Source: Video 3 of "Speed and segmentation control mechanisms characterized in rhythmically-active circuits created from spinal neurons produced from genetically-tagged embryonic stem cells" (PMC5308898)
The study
The authors differentiate mouse embryonic stem cells carrying fluorescent reporters into spinal neuron subtypes, purify them by cell sorting, mix them in set numbers and record the activity of the resulting networks.

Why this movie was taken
It is the drug condition paired with Video 2, which shows the same network without drug. The network contains 100,000 motor neurons (excitatory, Hb9:GFP line) and 10,000 V1 interneurons (inhibitory, En1:Cre; tdTomato line) plated on mouse cortical astrocytes and imaged about 14 days later. Here strychnine and picrotoxin, which block inhibitory synaptic transmission, have been applied. A calcium indicator dye (Oregon Green 488 BAPTA-1) reports neuronal activity. Colour is not cell type: it is the calcium intensity change (dF/F), pseudocoloured on a scale running from black to white. Single field, widefield epifluorescence, 4x objective; methods give 20 frames per second. Playback is 10x real speed; no clock is printed, and many frames in the file are repeats. Scale bar 800 µm (printed as "800 µM").

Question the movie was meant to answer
How is activity distributed over space and time across this network when inhibitory transmission is blocked?

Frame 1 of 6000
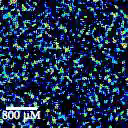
The network is a reduced spinal circuit in which motor neurons outnumber V1 interneurons ten to one, growing on cortical astrocytes that support their survival and synapses. Motor neurons excite one another through recurrent synapses. When enough of them fire together, this feedback can recruit the rest into a burst, and calcium entering through voltage-gated channels raises the indicator signal. V1 neurons in the spinal cord release glycine and GABA, which open chloride channels and usually restrain their targets. Strychnine blocks glycine receptors and picrotoxin blocks GABA-A receptors, so the V1 cells may still fire but their fast inhibitory output should be largely silenced. The experiment asks whether activity then stays local or spreads through the whole excitatory population.

At this moment the network appears to be between bursts. Signal is scattered in small, unconnected specks across the roughly 3 mm field, with no continuous active territory and no wavefront, so neurons are not visibly firing as one population. Some specks may be single cells or small clusters with raised calcium, but many are probably baseline noise amplified by dF/F scaling, and one frame cannot separate them. The dye does not distinguish motor neurons from V1 cells, and astrocytes may contribute too.

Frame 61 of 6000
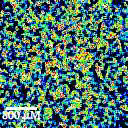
The network has just fired a population-wide burst and is now recovering from it. After a quiet stretch in which the specks reshuffled without building up, which supports reading most of them as noise, calcium rose across almost the whole field between two successive views ten frames apart. No initiation site or wavefront is resolved. Recurrent motor neuron excitation, with glycine and GABA-A receptors blocked, probably recruited the population faster than this sampling can follow. The display saturates at the peak, hiding differences in amplitude, and scattered widefield light may fill gaps between active cells.

Calcium then fell everywhere, more slowly than it rose, and now remains patchily above the resting level. The centre stayed high longest, perhaps from denser cells or a stronger response. This tail probably reflects calcium clearance and dye unbinding after most spiking stopped. Because fast inhibition is blocked, transmitter depletion or calcium-activated potassium currents are likelier to have ended the burst.

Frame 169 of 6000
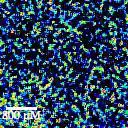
The network has finished clearing the burst's calcium and settled into a quiet interval. Most of the remaining signal disappeared early. A smaller decline followed, and the network then stayed near its pre-burst level, with scattered specks that change from view to view. The central territory that recovered last no longer stands out. Pumps and exchangers have probably returned calcium to rest, while motor neuron terminals refill their vesicle pools and spike-driven potassium currents fade.

No second population burst occurs in this interval. Fast glycine and GABA-A inhibition should be blocked, so this silence probably reflects the excitatory cells' own refractoriness; GABA-B receptors, which these drugs spare, could also contribute.

At the very end, calcium is denser along the lower left edge than elsewhere, by more than the usual flicker, while the rest of the field stays at rest. A local group of neurons there, or just outside the field, may be starting to fire together. One moment cannot show whether that activity will spread.

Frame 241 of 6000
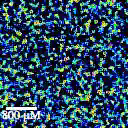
The network has fired a second population-wide burst and returned towards rest, so the earlier silence was a recovery period. It followed the first by about 140 frames. The rise just seen along the lower left edge came immediately before calcium neared saturation across almost the whole field, within about ten frames. That edge is therefore a candidate starting point. Probably, once vesicles had refilled and spike-driven potassium currents had faded, a small group firing there was enough for recurrent motor neuron excitation to reignite the population, with fast inhibition blocked. The spread itself was too fast to follow, so a wave is not proven.

At the burst the centre and upper right were most completely saturated, and the left and lower margins less so. Their lower signal does not rule out an origin there, because cells that fire first can also begin to dim first. Denser or better connected central cells, or uneven background light, could contribute too.

Calcium fell steeply, then more slowly, to scattered flicker, consistent with spiking stopping early and clearance following. Two bursts hint at a cycle but cannot establish a regular period.

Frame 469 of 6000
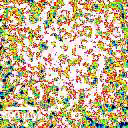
The network is in a third population-wide burst and calcium is already falling. After a quiet interval with no local build-up, calcium reached saturation across practically the whole field, margins included, within ten frames. It is now near saturation through the centre and toward the upper right, and weaker along the left, right and lower margins. The marginal cells were therefore fully recruited, and their weaker signal now belongs mainly to the decline. The same gradient in three bursts favours a fixed cause, such as denser or better connected central neurons, over a wandering focus, though uneven illumination or background remains possible. The rise was again too fast to show an origin, and the lower left edge gave no advance rise this time.

Specks thinned slightly early in the interval and then stayed sparse, so my earlier statement that the network had returned towards rest was a little premature: some burst calcium was still clearing.

This burst came about 280 frames after the second, twice the first interval. With fast inhibition blocked, recovery of vesicles and excitability probably makes the motor neurons ready to burst, while chance spontaneous firing sets the exact moment, giving recurrent but irregular all-or-none events.

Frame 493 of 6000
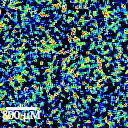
The network has ended its third burst and is clearing the calcium, with no sign of a second discharge riding on the decline. Signal fell from near saturation to an intermediate level within eight frames, then more slowly to the scattered specks seen now. The true drop was larger, because saturation hides the peak. Spiking probably stopped early across the whole population, leaving pumps, exchangers and dye unbinding to set the slower tail.

Every region dimmed together, with no retreating front. Midway, the centre and upper right were still higher than the lower margin, as expected if regions with larger responses simply had more calcium to clear. That gradient has now nearly gone, so it belongs to the burst response rather than to a constant signal offset, although background light could still scale it.

With fast inhibition blocked, exhaustion of excitatory drive remains a likely brake. The specks are still fairly dense, so full recovery is not established.

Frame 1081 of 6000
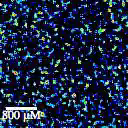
The network has finished clearing the calcium left by its third burst and is at rest. Most of the remaining decline came within the first hundred or so frames, and the specks have since stayed sparse with only small fluctuations. This confirms that the denser specks in the previous note were largely residual calcium. The centre and upper right, which responded most strongly, no longer stand out, so high calcium there is tied to bursts rather than to continuous firing.

Neither a population burst nor a growing local focus occurs anywhere in this stretch. About 600 frames have now passed since the third burst, far longer than the earlier intervals of about 140 and 280 frames, so this is a genuine long silence. Small diffuse rises along the way are no larger than the flicker.

Even with fast inhibition blocked, the motor neurons do not stay continuously active. Transmitter stores that supported a new burst after 140 frames have probably recovered long ago. The long silence therefore probably reflects a slower brake, such as accumulated potassium currents in the excitatory cells, or simply the wait for a chance trigger.

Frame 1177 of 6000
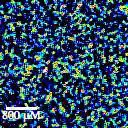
The network has fired another population-wide burst, the fourth, and is clearing its calcium. It ended a silence of about 680 frames since the third burst. Specks stayed sparse with no growing local focus, then calcium reached saturation almost everywhere within ten frames, still too fast to reveal an origin. With fast inhibition blocked, recurrent motor neuron excitation probably carried the whole population past threshold together.

As at the peak of the third burst, the margins saturated too, leaving only small gaps, mostly near the edges and lower corners. The peripheral neurons are therefore recruited strongly, and their weaker signal at other moments mainly reflects views taken during the decline. A much longer rest could have let vesicle pools refill further and enlarged this burst, but saturation prevents a comparison.

Calcium then became intermediate and highest around the centre, supporting a stable regional difference; it has since fallen further across the field. Specks remain denser than before the burst, so clearance is unfinished, and no second discharge interrupts the decline.

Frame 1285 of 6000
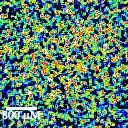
The network has fired a fifth population-wide burst, which crossed the field as a wave, and is partway through clearing its calcium. Residue from the fourth burst first thinned to sparse specks, with no local focus growing. Within ten frames calcium then saturated through the lower, left and central territory while the upper right corner, beyond a curved boundary, was still low. Ten frames later that corner had caught up and the rest had begun to dim. Activity therefore advanced toward the upper right, probably from the lower or left side or from outside the field; the starting point itself was not caught. Blocking fast inhibition probably leaves little to stop each group of motor neurons from recruiting the next.

This burst came about 120 frames after the fourth, against about 680 before it. The excitatory population can therefore re-ignite soon after its calcium recovers, and the long silences need a further explanation, such as slower adaptation or waiting for chance firing to cross threshold.

Calcium has now fallen everywhere to an intermediate level, with the centre and upper right still highest. Late recruitment could add to the upper right's excess, but not explain the central one, which also appears in bursts without a visible front.

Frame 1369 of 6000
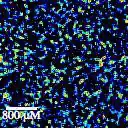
The network has cleared most of the fifth burst's calcium and fallen quiet, without re-igniting. Calcium dropped from its intermediate level to scattered specks within fourteen frames. The specks then thinned only a little, with a slight rise midway that is no larger than the flicker. This again fits spiking that stopped early, with pumps, exchangers and dye unbinding handling a small residue. The centre and upper right lost their excess in that first step, so the regional difference again accompanies the burst.

Earlier bursts stayed clearly visible for longer than the spacing of these views, so a comparable population burst was probably not missed. About 100 frames have passed since the fifth burst, roughly the shortest interval seen so far. The motor neurons have probably regained much of their transmitter and excitability, but calcium cannot show this directly. No persistent local cluster shows where the next burst might start, even with fast inhibition blocked.

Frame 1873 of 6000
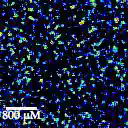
The network is at rest throughout, with no population burst and no local focus that persists or spreads. The specks were slightly denser early in the interval, then thinned unevenly and are now sparser than at its start. The early excess is no larger than the flicker. The slow thinning probably reflects the last burst calcium being pumped out, though dye bleaching or the dF/F baseline could also lower the signal.

About 600 frames have now passed since the fifth burst, a second long silence close to the one between the third and fourth. The bursts so far therefore suggest two kinds of interval, short ones of 120 to 140 frames and pauses several times longer. Blocking fast inhibition has not locked the motor neurons into sustained firing. Transmitter depletion probably helps end each burst, while a slower brake, such as accumulated potassium currents, may hold the population quiet after a close pair; chance waiting remains possible. The central and upper right territory shows no lasting excess at rest, again tying its stronger signal to bursts.

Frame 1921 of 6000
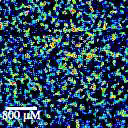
The network has fired a sixth population-wide burst, about 620 frames after the fifth, and is clearing its calcium. The burst arose from one of the sparsest resting states yet, with no local build-up, and reached near-complete saturation within eight frames. With fast inhibition blocked, recurrent motor neuron excitation probably needed only a small, undetected trigger.

The extreme upper right corner stayed below saturation at that moment. Eight frames later it was about as high as the other margins, although most of the field had already dimmed. The same corner lagged in the fifth burst, so cells there were probably recruited last again, by a wave that had already crossed most of the field. Two similar lags favour a repeated route toward the upper right, although its starting point was not caught.

Calcium then fell quickly, with the centre highest as before, and more slowly to specks still denser than before the burst. Spiking therefore probably stopped early, leaving residual calcium for pumps and exchangers to clear. No second discharge interrupts the decline.

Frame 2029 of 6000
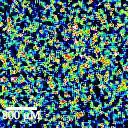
The network has fired a seventh population-wide burst and is partway through clearing it. Residual calcium from the sixth burst thinned early, then specks stayed sparse, with no focus growing before the burst. Calcium was next near saturation almost everywhere, again rising too fast to show an origin.

This burst followed the sixth by about 130 frames, close to the 120 frames between the fourth and fifth. Again a long silence was followed by two bursts in quick succession. The excitatory population therefore re-ignited soon after its calcium returned to rest, probably once vesicles and excitability had recovered enough for spontaneous firing to spread without fast inhibition.

The centre and upper middle saturated most completely, with gaps mainly along the left, lower and right margins. The far upper right corner was not distinctly low, but calcium was already fading along the margins at that moment. Any late recruitment there would have been over, so this burst does not test whether that corner is recruited last. Eighteen frames later calcium has dropped across the whole field, leaving dense, patchy residue and little regional difference, consistent with spiking having stopped everywhere while clearance continues.

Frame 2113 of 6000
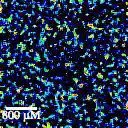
The network has finished clearing the seventh burst's calcium and is quiet again, without re-igniting. The largest drop came within the first fourteen frames, and a slower decline reached sparse specks by about sixty frames after the saturated view. The level has changed little since, as expected if pumps and exchangers removed a residue after spiking had stopped.

No population burst was missed here. About 100 frames have passed since the seventh burst, approaching the shorter intervals of 120 to 140 frames, so the motor neurons may already be excitable again and waiting for a chance trigger. With fast inhibition blocked, silence at this stage again points to brakes within the excitatory cells.

The centre, which responds most in bursts, is now slightly sparser than the margins. Denser, brighter cells there could give steadier dF/F at rest, but the difference is close to the flicker. No local focus persists or grows.

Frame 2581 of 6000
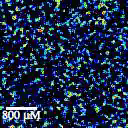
A local group of neurons has fired without recruiting the rest of the network. About 50 frames ago calcium rose in the upper central part of the field, clearly above the flicker but far below burst level. Neighbouring territory rose only weakly. The rise was gone within ten frames, and the population did not burst. Even with fast inhibition blocked, therefore, local activity does not always spread. Probably too few motor neurons fired, or their targets were still adapted, so recurrent excitation fell short of threshold.

Otherwise the network is at rest. Specks reshuffle from view to view, and no population burst has occurred in the roughly 570 frames since the seventh, a third long silence after a close pair of bursts.

The centre is no longer sparser than the margins, so my suggestion of steadier resting signal there gains no support and that difference was probably flicker.

Calcium again sits at its low resting level although fast inhibition is blocked. The motor neurons are not locked into sustained firing, and probably wait for enough chance spikes to coincide.

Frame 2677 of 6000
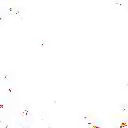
The network has fired two more population-wide bursts, the eighth and ninth, and is at or near the peak of the latter. The eighth crossed the field as a wave, as the fifth did. Calcium saturated through the lower and central territory while the whole upper margin and upper right were still near rest behind a curved front, and ten frames later these had risen too. Activity therefore spread upward and toward the upper right, the direction suggested by the fifth and sixth bursts. It then fell to an intermediate level and more slowly to scattered specks. The ninth went from scattered specks to near-complete saturation within about six frames, with no growing focus before it and no resolvable origin.

The two bursts were about 90 frames apart, the shortest interval yet, again a close pair after a long silence. Specks just before the ninth were still denser than before the eighth, so the motor neurons can re-ignite before calcium has fully cleared, contrary to what I suggested earlier.

Even so, nearly the whole field saturates, with the few remaining gaps mostly near the margins. With fast inhibition blocked, a partly recovered transmitter supply is probably enough for recurrent excitation to recruit everyone. Saturation and residual calcium prevent comparison of burst strength.

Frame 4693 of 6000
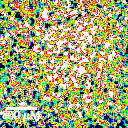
The network has fired five more population-wide bursts since the ninth, and calcium from the last of them, the fourteenth, is falling. The tenth to twelfth formed a cluster, about 150 and 90 frames apart, after a silence of about 840 frames. A silence of about 870 frames followed. The thirteenth and fourteenth then came only about 50 frames apart, the shortest interval so far, the second starting while specks were still dense. Repeated bursting has therefore not exhausted the excitatory cells, and with fast inhibition blocked they can re-ignite during recovery. Long silences after each cluster suggest a slower brake, probably adaptation that builds up over bursts; disinhibited cortical cultures group their network bursts similarly (PMC3795681).

The origin varied. In the eleventh burst the upper right was again recruited last. Just before the twelfth, calcium rose along the lower edge, most at the lower left. Just before the thirteenth it rose instead at the upper left. Several groups of neurons can therefore probably trigger the population. Before the tenth, a group in the upper part fired alone and faded within ten frames, a second local event that failed to spread.

Calcium is now highest through the centre and upper middle and lower along the margins, the usual gradient of the decline, which fits a lasting difference in cell density or connectivity, with uneven background still possible.

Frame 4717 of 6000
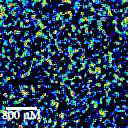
The network has ended its fourteenth burst and cleared most of its calcium. Calcium dropped steeply across the whole field within four frames, then thinned more slowly to sparse specks that have changed little over the last eight. Spiking therefore probably stopped almost together across the population, leaving a small residue for pumps, exchangers and dye unbinding.

After the steep drop the centre and upper middle were still somewhat higher, and that excess has now gone, again tying it to the burst. The fall follows much the same course as after the third burst once the lower resting level late in the recording is allowed for. A burst that came only about 50 frames after another therefore cleared normally.

No further discharge interrupts the decline. Even late in the recording, with fast inhibition blocked, the excitatory cells probably still terminate their own bursts through transmitter depletion or potassium currents.

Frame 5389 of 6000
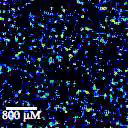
The network has cleared the remaining calcium from the fourteenth burst and has stayed at rest since. Specks thinned clearly across the field within the first 112 frames, so the sparse level in my previous note still included residual burst calcium. Pumps, exchangers and dye unbinding probably removed that slow remainder well after spiking had stopped.

Since then specks have fluctuated without forming a persistent or spreading group of active neurons. A slight, diffuse increase 112 frames ago is within the flicker, and the network is now in the sparsest state of this stretch. No population burst has occurred for about 700 frames, so this is another long silence after a close pair, as expected if a slow brake in the excitatory cells outlasts the recovery of their calcium.

Late in the recording, with fast inhibition blocked, the excitatory cells still return to low calcium between bursts. The resting level is, if anything, lower than at the start. This argues against a progressive build-up of resting calcium, although dye bleaching or the dF/F baseline could mask a small one.

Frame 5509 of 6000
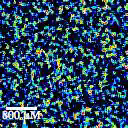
The network has fired two more population-wide bursts, the fifteenth and sixteenth, and is clearing the second. The fifteenth ended a silence of about 720 frames. It crossed the field as a wave: calcium saturated on the left and through the centre while the right margin, most of all the upper right, was still near rest, and ten frames later the right had joined. The sixteenth began about 80 frames later, before calcium had returned to its earlier low, so late in the recording the motor neurons can still re-ignite during recovery.

Just before the sixteenth, calcium rose along the lower left edge while the rest stayed low. The same region rose just before the second and twelfth bursts, although the thirteenth began at the upper left. With fast inhibition blocked, neurons at or just outside the lower left edge probably start some bursts, which recurrent excitation carries across toward the upper right. They are a favoured starting place rather than the only one.

The sixteenth also reached saturation across most of the field, with gaps mainly along the lower and right margins, so partly refilled transmitter stores still sufficed to recruit everyone. Calcium has since fallen everywhere to dense specks, so clearance is unfinished.

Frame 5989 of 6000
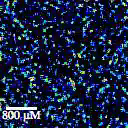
The network has cleared the sixteenth burst's calcium and ends the recording close to rest. Specks thinned most within the first 80 frames, then a little more over the next 160, and have since only fluctuated. This again fits a small residue being removed by pumps and exchangers after spiking stopped. No further burst occurs, so the recording ends inside another long silence after a close pair.

The lower left edge, where several bursts appeared to start, shows no persistent activity at rest. Any trigger there is therefore probably brief firing that happens to cross threshold, not a steadily active focus.

Across the movie, with fast inhibition blocked, sixteen bursts each recruited nearly the whole field. Only two clear local events, both in the upper part of the field, faded without spreading. Intermediate sizes are missing, as expected if recurrent motor neuron excitation carries any event past a threshold to completion, while transmitter depletion or potassium currents end it. Whether blocking inhibition created this nearly all-or-none pattern can be judged only against the drug-free recording.

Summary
Motor neurons in this culture excite one another through recurrent synapses. Strychnine and picrotoxin should silence the fast glycine and GABA output of the V1 interneurons, although the dye cannot separate the two cell types. The network alternated between rest (frames 1, 1873, 5989) and sixteen calcium bursts across nearly the whole field, peaking near frames 41, 181, 461, 1141, 1261, 1881, 2011, 2591, 2681, 3521, 3671, 3761, 4631, 4681, 5401 and 5481. From the fourth on they came in clusters of two or three, 50 to 150 frames apart, separated by silences of about 580 to 870 frames. Most of each rise took ten frames or less; calcium then fell steeply and cleared more slowly (frame 493). Several bursts crossed the field as waves. A small group of neurons probably triggered each one, and recurrent excitation spread it. Transmitter depletion and potassium currents probably stopped spiking, while pumps, exchangers and dye unbinding shaped the tail. Repeated file frames and the lack of a clock prevent reliable conversion to seconds.

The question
The movie largely answers this. In space, activity was nearly all-or-none: sixteen events filled the field, and only two clear local ones (near frames 2531 and 3321, about a tenth of the field) failed to spread. Global bursts were not perfectly synchronous: fronts were caught moving toward the top or right (frames 1261, 2591, 3671, 5401). In time, bursts were clustered and separated by long silences. In Video 2, the same network without drug, about 37 events were detected with the same kind of measure, of graded size, and roughly 15 covered less than 90% of the field, 10 of them no more than half. This supports inhibition as what divides the network and keeps some events small. It is one network, and the two colour scales may differ, so amplitudes should not be compared directly.

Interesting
1. Close bursts followed by long silences suggest two brakes: fast transmitter depletion ending each burst, and slower adaptation ending each cluster. Disinhibited cortical cultures show similar grouping, modelled with depression, facilitation and adaptation (PMC3795681). The timing is secure, the mechanism a guess. Blocking calcium-activated potassium channels should shorten the silences if they are the slow brake.

2. Waves had a favoured route. The lower left rose just before the second, twelfth and sixteenth bursts (frames 171, 3751, 5471), and the upper right lagged in five others. But the thirteenth began at the upper left (frame 4621). Confidence is fair for the route, low for a fixed pacemaker. Analysing every unique frame over a wider field, then locally silencing the lower left, would test it.

3. During decline, calcium was repeatedly highest through the centre (frames 469, 4693), even in the burst that began at the upper left, and the excess vanished at rest. Denser or better connected neurons could explain this, but uneven illumination or background remains possible. Unsaturated, background-corrected dF/F could be compared with cell and synapse density.

